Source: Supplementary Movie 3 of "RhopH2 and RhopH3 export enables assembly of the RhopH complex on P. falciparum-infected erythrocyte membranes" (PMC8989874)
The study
The authors tag the proteins RhopH2, RhopH3 and Clag3, which together make up the RhopH complex linked to nutrient uptake by infected red blood cells. They follow where each protein is through the parasite's blood-stage cycle. The proteins are stored in rhoptries, secretory organelles of the merozoite (the invasive form), which discharge their contents during invasion.

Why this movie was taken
It follows RhopH2 live around the time of invasion. Merozoites carry RhopH2 tagged at its own gene with mNeonGreen (presumably the green channel; the colour is not stated). Parasites are stained with MitoTracker deep red (cyan) and human red blood cells with the membrane dye Di-4-ANEPPDHQ (magenta). No inhibitor is mentioned. Imaging is by lattice light-sheet microscopy at 36 °C, deskewed and deconvolved; whether frames are single planes or projections is not stated. One panel, 119 frames; the frame interval is not given and no clock is visible in the supplied frames. Scale bar 2 µm.

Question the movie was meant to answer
Where is the RhopH2 signal in the merozoite and red blood cell around invasion, and does its distribution change over time?

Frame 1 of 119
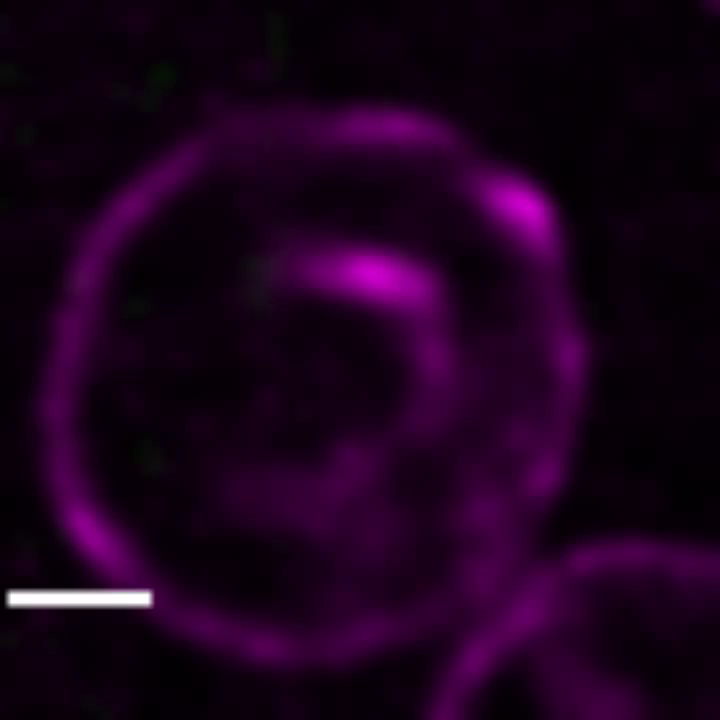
The system is a host–parasite pair: a human red blood cell and the *P. falciparum* merozoite, which must enter it to replicate. A merozoite attaches, reorients its apical end toward the host membrane and discharges its rhoptries as it drives itself through a tight junction, wrapped in a vacuole membrane made largely from host lipid (PMC8206130). RhopH2 travels in those rhoptries with RhopH3 and Clag3. In other work the complex passes to the new vacuole at invasion and only many hours later appears in the red cell membrane, where it supports nutrient uptake (PMC7840181). Tagging RhopH2 with mNeonGreen asks when it leaves the merozoite and where it goes, while MitoTracker marks the parasite and Di-4-ANEPPDHQ the host membrane.

At this moment the host appears uninvaded. Its membrane forms a smooth, closed outline about 8 µm across, touching a neighbouring red cell. The curved membrane inside is probably the wall of the biconcave dimple cut obliquely, although an internal membrane compartment cannot be excluded from one frame. No MitoTracker-labelled parasite is visible, and the mNeonGreen channel holds only faint specks, inside and outside the cell alike, so they are best read as background. A merozoite could still lie outside this view or plane.

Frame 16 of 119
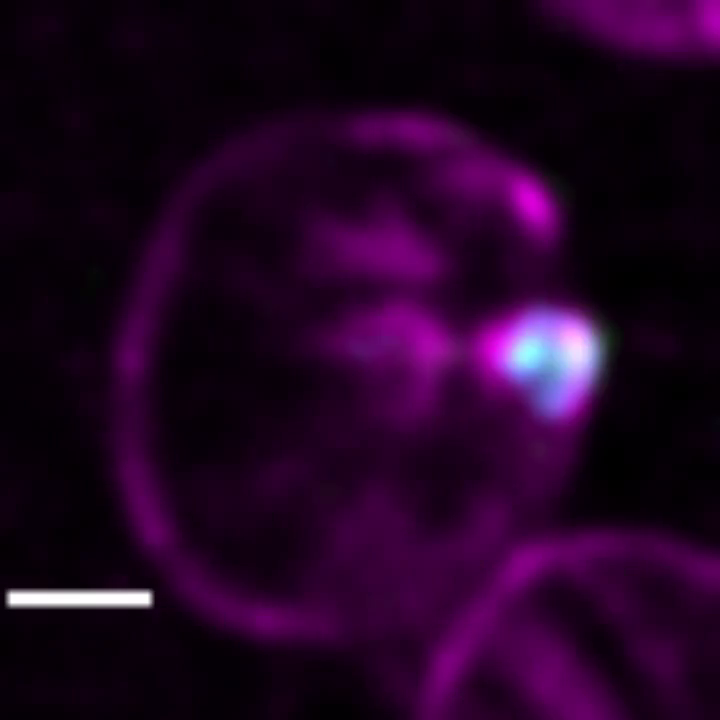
The merozoite has tumbled onto the red cell, committed apical end first, and is now being wrapped in host membrane. Parasite material appears beside the host at frame 4, with a second parasite briefly behind it at frame 7. RhopH2-mNeonGreen sits at one pole and MitoTracker at the other, and the poles keep swapping: RhopH2 points away from the host at frame 6, lies nearer it at 7, and points away again at 8, when the MitoTracker side overlaps the host outline. By frames 9–10 RhopH2 leads and MitoTracker trails, as expected of completed apical reorientation.

The host membrane then responds at the contact. A Di-4-ANEPPDHQ spot appears under the RhopH2-rich pole at frames 10–11, a dense spike projects inward at frame 12, and by frames 14–16 the label forms a horseshoe around the parasite. This is probably the infolding membrane of the nascent vacuole, perhaps with rhoptry lipid.

RhopH2 stays compact and intense through about frame 12, then becomes patchy and less concentrated at frames 13–16, the expected time for rhoptry discharge. The membrane and MitoTracker signals saturate there, so its amount cannot be read exactly. The host narrows slightly, and its inner membrane shifts near the parasite, favouring the dimple reading. The horseshoe is still open, so entry is not complete.

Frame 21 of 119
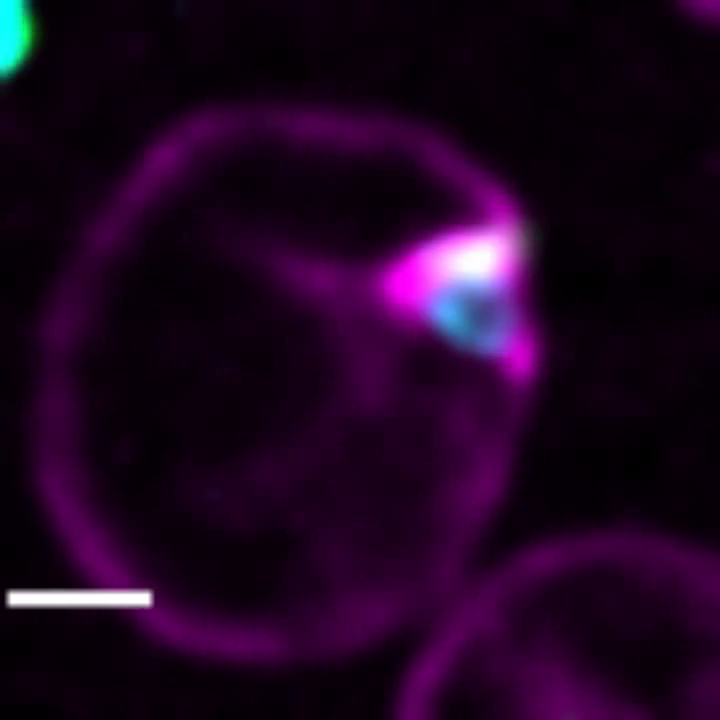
The merozoite has been enclosed: Di-4-ANEPPDHQ, a horseshoe at frame 16, forms a ring about 1.5 µm across around the parasite at frames 18–20. The ring is the new vacuole's membrane, densest at its inner end and where it meets the host surface, with thinner flanks. Enclosure in this section does not show whether the vacuole has pinched off. Frame 17 is blurred and displaced across the whole field, so its wide parasite is not a biological change.

RhopH2 is now dim and diffuse on the inward side, with MitoTracker stronger toward the entry side, the order expected if the apical end led. Where the labels do not saturate, its signal is only about a fifth of that at frames 9–12. A second parasite arriving outside at frames 20–21 carries very intense RhopH2, so bleaching alone is a poor explanation, and discharge with dilution, partly out of this section, fits better.

At frame 21 the membrane along the parasite's flank becomes extremely dense, joining the vacuole's inner cap to a dense patch on the host surface. All display channels saturate there, so the patch need not contain RhopH2. It is probably folded host membrane pressed against the vacuole for a moment, as an internal membrane strand also reaches the vacuole at frames 20–21.

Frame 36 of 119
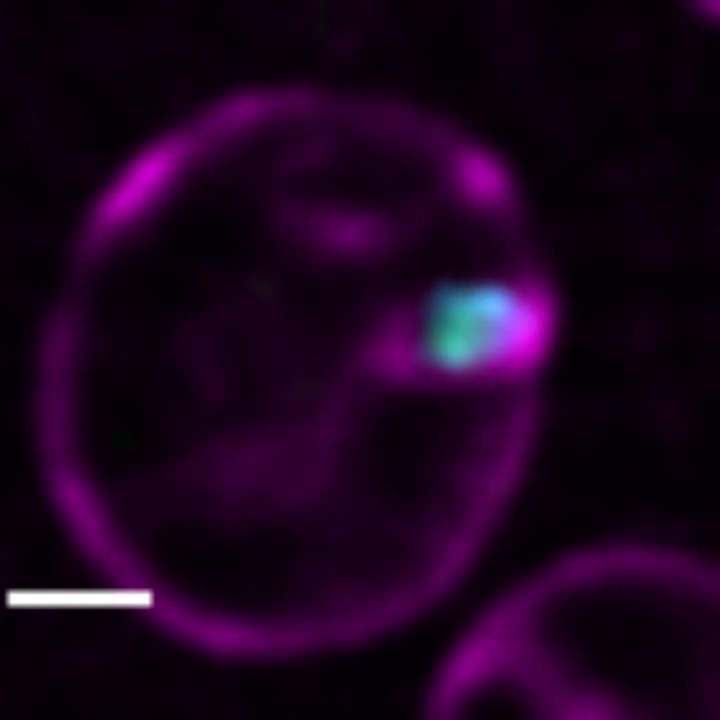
The invader has settled into a compact body just beneath the host surface, held in its vacuole, and the little RhopH2 it shows stays with it. The dense patch of frame 21 has gone by frame 22, so it was no stable compartment.

RhopH2-mNeonGreen fades around frames 26–28, then is clearer again, mostly on the inward side, by frames 30–36, while MitoTracker shifts around the parasite. Rotation or movement through the imaged depth probably explains this flicker. Other work describes the parasite twisting in its vacuole once inside (PMC8206130). Even at its clearest, RhopH2 stays well below its level before entry, so the drop during entry is not undone. Whether it is in the parasite or the closely fitting vacuole cannot be resolved.

Di-4-ANEPPDHQ still runs around the parasite, thick on the host-facing side where vacuole and surface membranes meet, with thinner arcs elsewhere that sometimes drop out of view. The vacuole may be joined to the surface or pressed against it. The host has rounded up and gains one new membrane-dense patch away from the parasite from about frame 26, while the patch nearer the parasite was present before invasion. Neither carries visible RhopH2. The parasites outside come and go at the field's edge without visibly entering this cell.

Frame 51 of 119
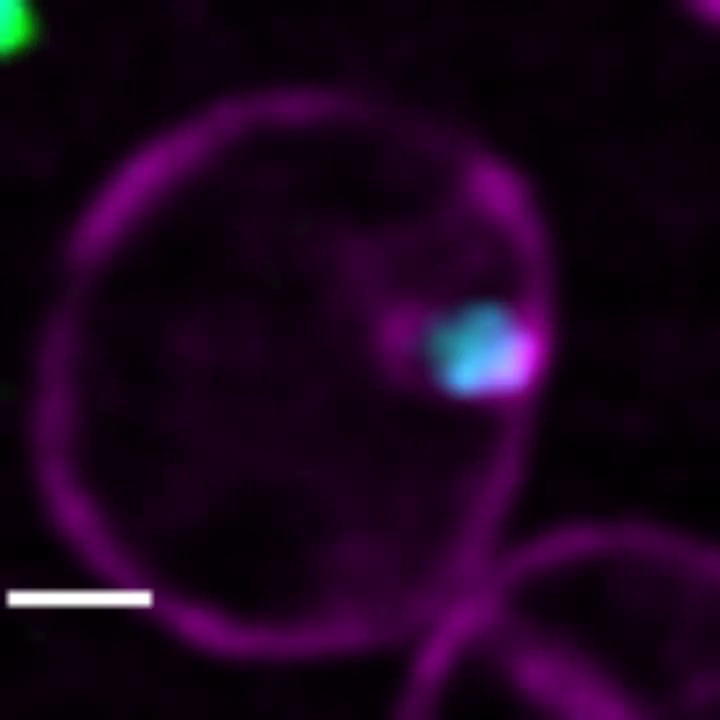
The invader holds its place beneath the host surface, consistent with a pause after entry in which parasite and vacuole settle. RhopH2-mNeonGreen stays confined to it as a dim patch on the inward side, with MitoTracker stronger toward the host surface. MitoTracker keeps shifting within the body, and at frame 43, less clearly at 49, it surrounds a darker centre. RhopH2 takes no clear part in that rim, so there is no support for a peripheral pool. It is clearest at about frame 41 and fainter by 50–51, and turning or a change of depth could produce such swings. The intense patch at the surface is saturated in membrane and MitoTracker, so RhopH2 there cannot be judged.

Di-4-ANEPPDHQ still outlines the parasite, faintly on its inner flanks and thickly where it meets the surface, and the host outline passes the parasite smoothly. Membrane gathered at the entry site may be spreading back, though pinching off is unproven. The separate internal membrane patch fades after about frame 41, probably as the dimple reshapes. The host touches its neighbour by frame 51 without visible RhopH2 along its membrane. Parasites outside, in and out of view at the field's edge, remain far richer in RhopH2, as expected if their rhoptries are still loaded.

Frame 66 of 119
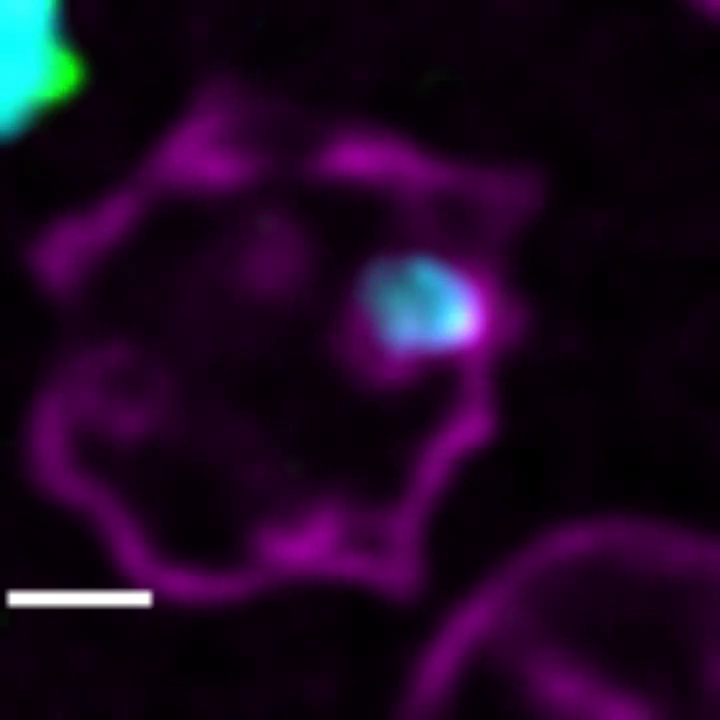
The host red cell is now undergoing echinocytosis, the crenation that commonly follows merozoite entry. Its outline stays smooth through frame 56, flattens at 57, and by frame 58 has an inward fold and a corner. Facets sharpen by frame 62, and by frame 66 blunt spicules alternate with concave stretches. The cross-section shrinks, from about 50 µm² while round to about 41 µm², and the cell pulls away from its neighbour, which stays smooth, so the cause is probably local to this cell. Water loss through potassium channels has been proposed, but blocking the Gardos channel did not prevent crenation in other work, which favours rhoptry material or lipid entering the membrane (PMC8206130). This movie cannot separate them.

The parasite is carried inward with the retracting surface. From about frame 63 Di-4-ANEPPDHQ again encloses it as a clear ring, thickest at the surface, so it lies wholly within a membrane in this section. MitoTracker forms a rim around a darker centre through much of frames 53–63, but RhopH2 is then almost undetectable and does not share that rim. A dim RhopH2 patch returns inside the ring at frames 64–65, so the protein was not lost. No RhopH2 is visible on the spicules. Outside, newly visible parasite material keeps an intense RhopH2 patch, consistent with loaded rhoptries.

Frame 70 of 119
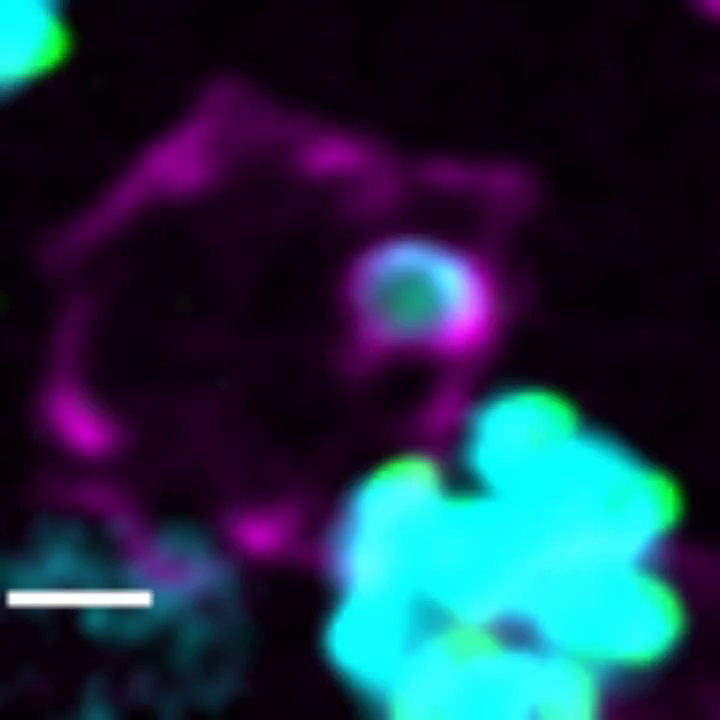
The infected red cell stays crenated, with flat facets and blunt spicules persisting as membrane-dense patches shift along its edge, while a clump of parasites drifts in beside it over frames 67–70. Its lobes are probably merozoites that have not dispersed after egress. Several carry an intense RhopH2 cap at their outer pole, as expected of loaded rhoptries in merozoites packed with their apical ends outward. The clump overlaps the host's edge, but the host membrane can be followed unbroken and undented beneath it, so no entry is under way. Faint, granular MitoTracker material without visible RhopH2 also appears nearby by frame 69; its identity is unclear.

Inside the host, Di-4-ANEPPDHQ now forms a clear, closed ring about 1.5 µm across around the parasite, thickest toward the surface. It is the vacuole membrane in section. At frame 70 MitoTracker forms a rim within it, and RhopH2 is a dim, diffuse patch near the centre, unlike the polar caps outside. RhopH2 thus stays inside the vacuole, with none visible on the host membrane.

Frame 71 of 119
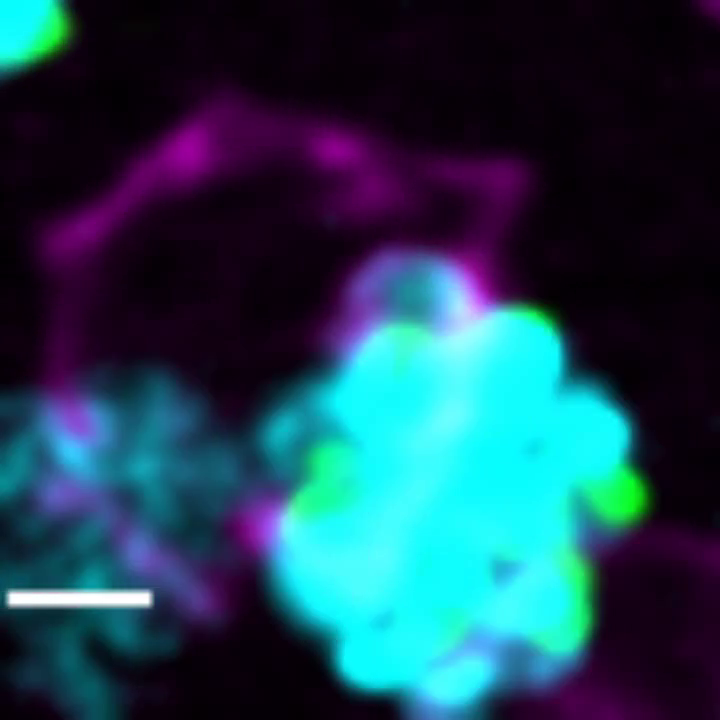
The undispersed merozoite clump moves bodily onto the host within this single frame, now overlapping the invaded parasite. Such a jump fits passive drift or tumbling of a cohesive group better than separate merozoites each reorienting to invade. The host membrane can be followed beneath it with the same facets and spicules and no matching dent or new membrane ring, so the clump lies above or below the cell rather than inside it.

RhopH2 still caps several outer lobes. One tip, now in profile, carries strong RhopH2 with little MitoTracker, as expected of a loaded apical end away from the mitochondrion. No discharge or entry is evident.

The invaded parasite's vacuole membrane is still a closed ring, thickest toward the host surface, and its MitoTracker-rich rim and weak central RhopH2 remain where the clump does not cover them. Its lower edge is overlain, so RhopH2 there may belong to the clump and cannot be read as release. The granular MitoTracker material also overlaps the host's edge, still unidentified and without clear RhopH2.

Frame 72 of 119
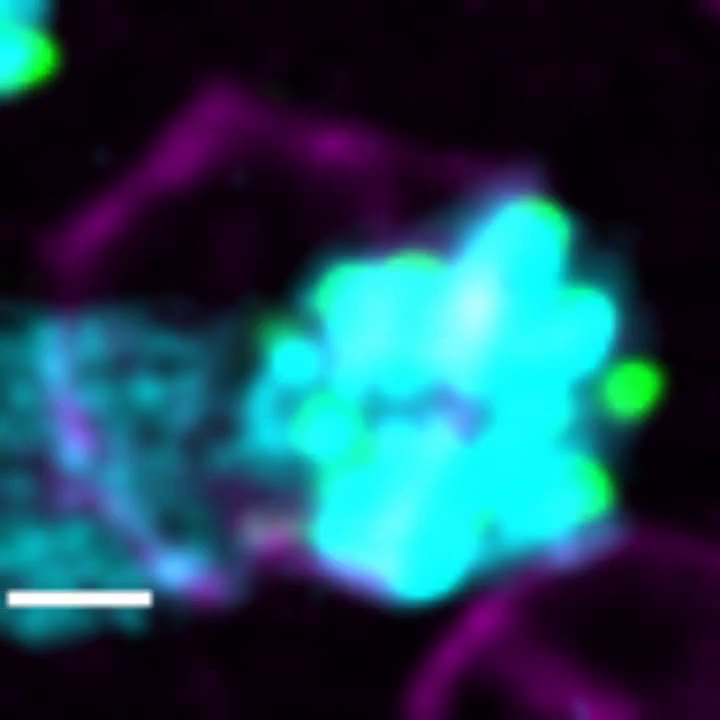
The undispersed merozoites move together again, shifting by about 1.4 µm further onto the crenated host and turning slightly, which supports tumbling of a cohesive group over independent invasion. Their lobes now radiate around a darker, weakly Di-4-ANEPPDHQ-labelled centre, probably host membrane showing through a gap between merozoites, though leftover schizont membrane is possible.

RhopH2 still caps several outward tips. The tip with little MitoTracker now appears as a separate round spot, just under 1 µm across. It is probably the apical end of a merozoite whose body lies out of plane, though detachment is possible. It stays compact, so it gives no sign of RhopH2 spreading.

The clump overlies the invaded parasite, so its RhopH2 cannot be followed here. Membrane label remains readable underneath: the host keeps its faceted outline with no dent, and the vacuole persists at the same place, blurred in this frame, with its dense surface-facing side still clear. The granular MitoTracker material spreads further across the host's edge as a meshwork, perhaps another cell or debris, and its overlap need not mean dye uptake by the host.

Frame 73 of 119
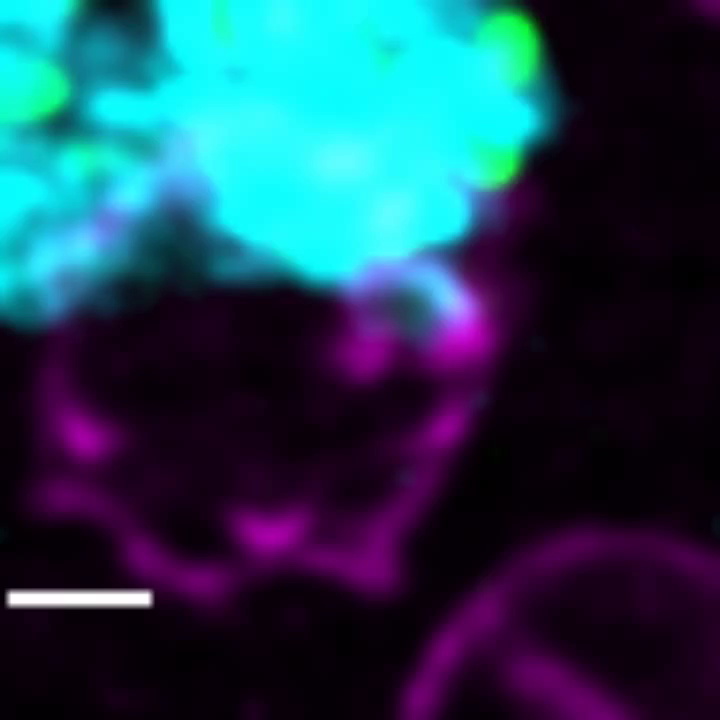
The merozoite clump is swept across the host rather than invading it: within one frame it moves more than 4 µm to the far edge, and the granular MitoTracker material shifts the same way. The neighbouring red cell stays put, so flow or drift of loose material is more likely than parasite motility. RhopH2 still caps two outer tips of the clump, consistent with loaded rhoptries. The separate RhopH2 spot is gone and may be one of these tips, so detachment remains unproven.

The uncovered host surface bears spicules and concave stretches, with membrane-dense patches but no clear RhopH2 or MitoTracker left behind, arguing against transfer from the overlying material. Its outline matches the one seen before the clump arrived, and the membrane beneath the clump's new position is also continuous, so the passage did not visibly deform the cell.

At the clump's edge the invaded parasite reappears, still at the host periphery and still outlined by its Di-4-ANEPPDHQ ring. Its RhopH2 is weak at best, and the clump's MitoTracker signal obscures one side, so loss cannot be inferred.

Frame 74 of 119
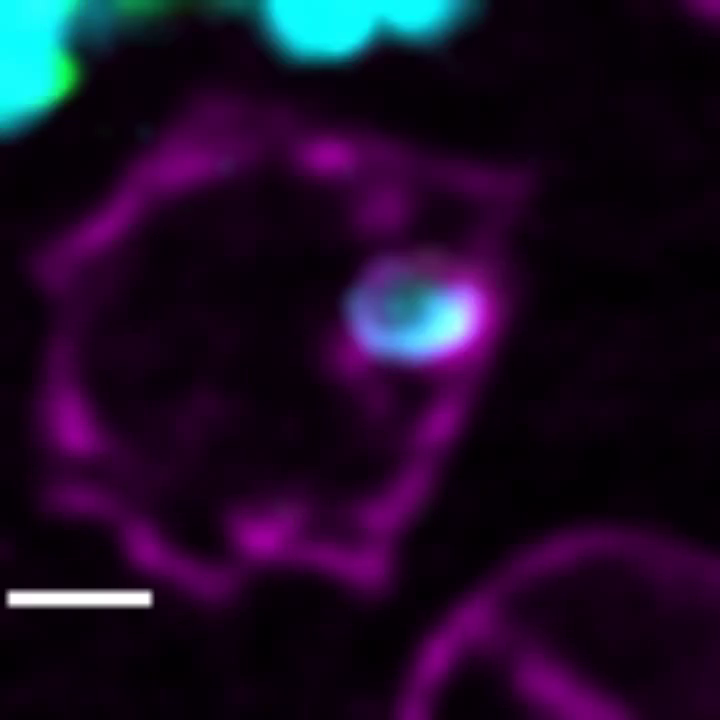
The merozoite clump leaves the host within one frame, without any visible entry, so its contact was probably passing contact by drifting material. Its remaining lobes now lie clear of the host edge, one with a RhopH2 cap still in place. The newly uncovered membrane is continuous and faceted, with no clear patch of RhopH2 or MitoTracker left behind, further evidence against transfer. The outline keeps nearly the same spicules as before the clump crossed, so crenation persists and the membrane was little disturbed.

The invaded parasite is intact and still just beneath the host surface. RhopH2 is faint but present inside a MitoTracker-rich rim, so its weakness under the clump was not loss. That rim is now strongest on the side that was weak before. The parasite may have turned, though the clump's overlap makes the comparison unsafe. Di-4-ANEPPDHQ encloses it as a complete ring, thickest on the surface-facing side. The vacuole is therefore closed around the parasite in this section, while any narrow neck to the surface would be lost in that thick side.

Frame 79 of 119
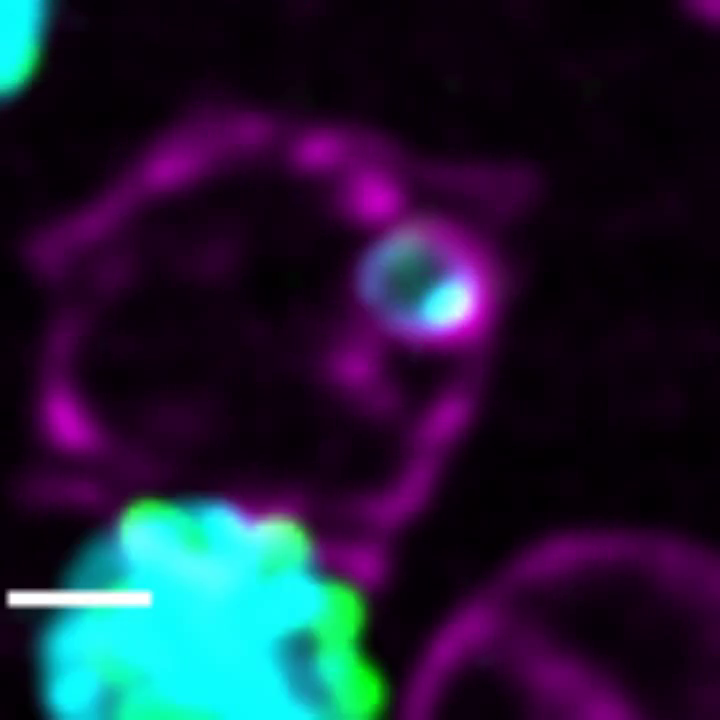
The invaded parasite stays lodged beneath the crenated surface, becoming rounder and sliding slightly along the host edge by frame 79. MitoTracker gathers from a broad crescent into a compact spot on the surface-facing side, which shifts back and forth slightly. This probably reflects the parasite's single mitochondrion changing orientation, with the weaker rim being dye elsewhere in the parasite. RhopH2 remains a dim, diffuse patch inside the vacuole ring, clearest at frames 77–78 and generally on the side away from the spot. RhopH2 over or under the parasite would look the same, so this does not separate parasite from vacuole. Di-4-ANEPPDHQ surrounds the parasite completely, thickest at the host surface, where vacuole and plasma membrane cannot be told apart.

The host keeps its facets while a merozoite clump enters view at frame 78 and covers its far edge at frame 79, with the host membrane still visible and undented beneath. Several outer lobes carry intense RhopH2, consistent with undischarged rhoptries. Whether this is the earlier clump returning is unknown. Its sudden arrival fits drift, and no entry is visible. The host membrane still lacks clear RhopH2.

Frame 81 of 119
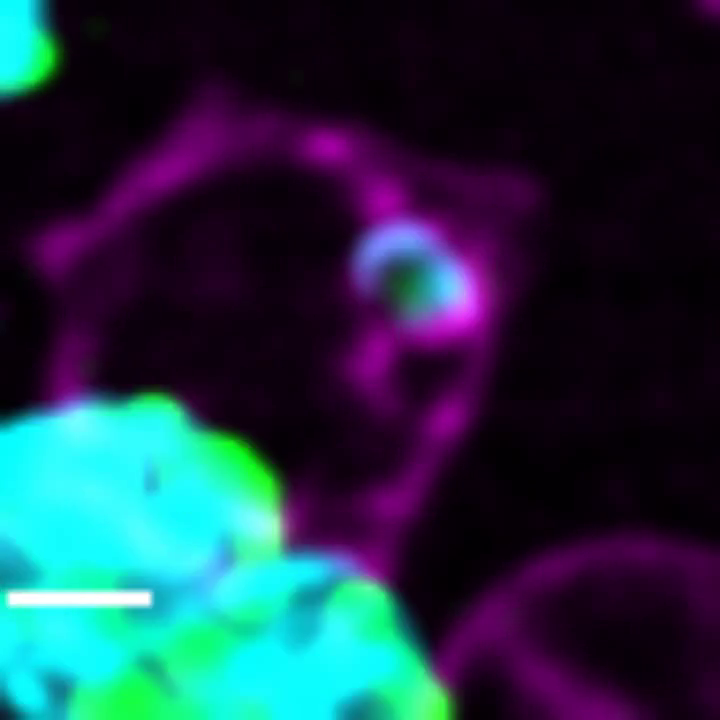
The invaded parasite keeps turning or flexing in place beneath the crenated surface. Its compact MitoTracker spot widens into a bar along the surface-facing side at frame 80, and by frame 81 a MitoTracker crescent also curves round the inward side while the surface-facing signal weakens without disappearing. Changes this quick fit a mitochondrion and rim seen from changing angles better than real redistribution, and twisting within the new vacuole is described in other work (PMC8206130). RhopH2 remains dim but clear inside the ring at frames 80–81, where MitoTracker is weakest, so dye overlap alone does not explain it. Its patch shifts to another side of the centre between the two frames, again suggesting rotation. It still cannot be assigned to parasite or vacuole. Di-4-ANEPPDHQ encloses the parasite, thickest at the surface.

Outside, more merozoites join or drift in beside the clump, making two abutting masses by frame 81, perhaps from separate schizonts. Some RhopH2-capped tips now face the host, yet the host membrane beneath stays continuous and none visibly enters, so having an apical end nearby is evidently not sufficient. The host keeps its spicules, and its membrane still lacks clear RhopH2.

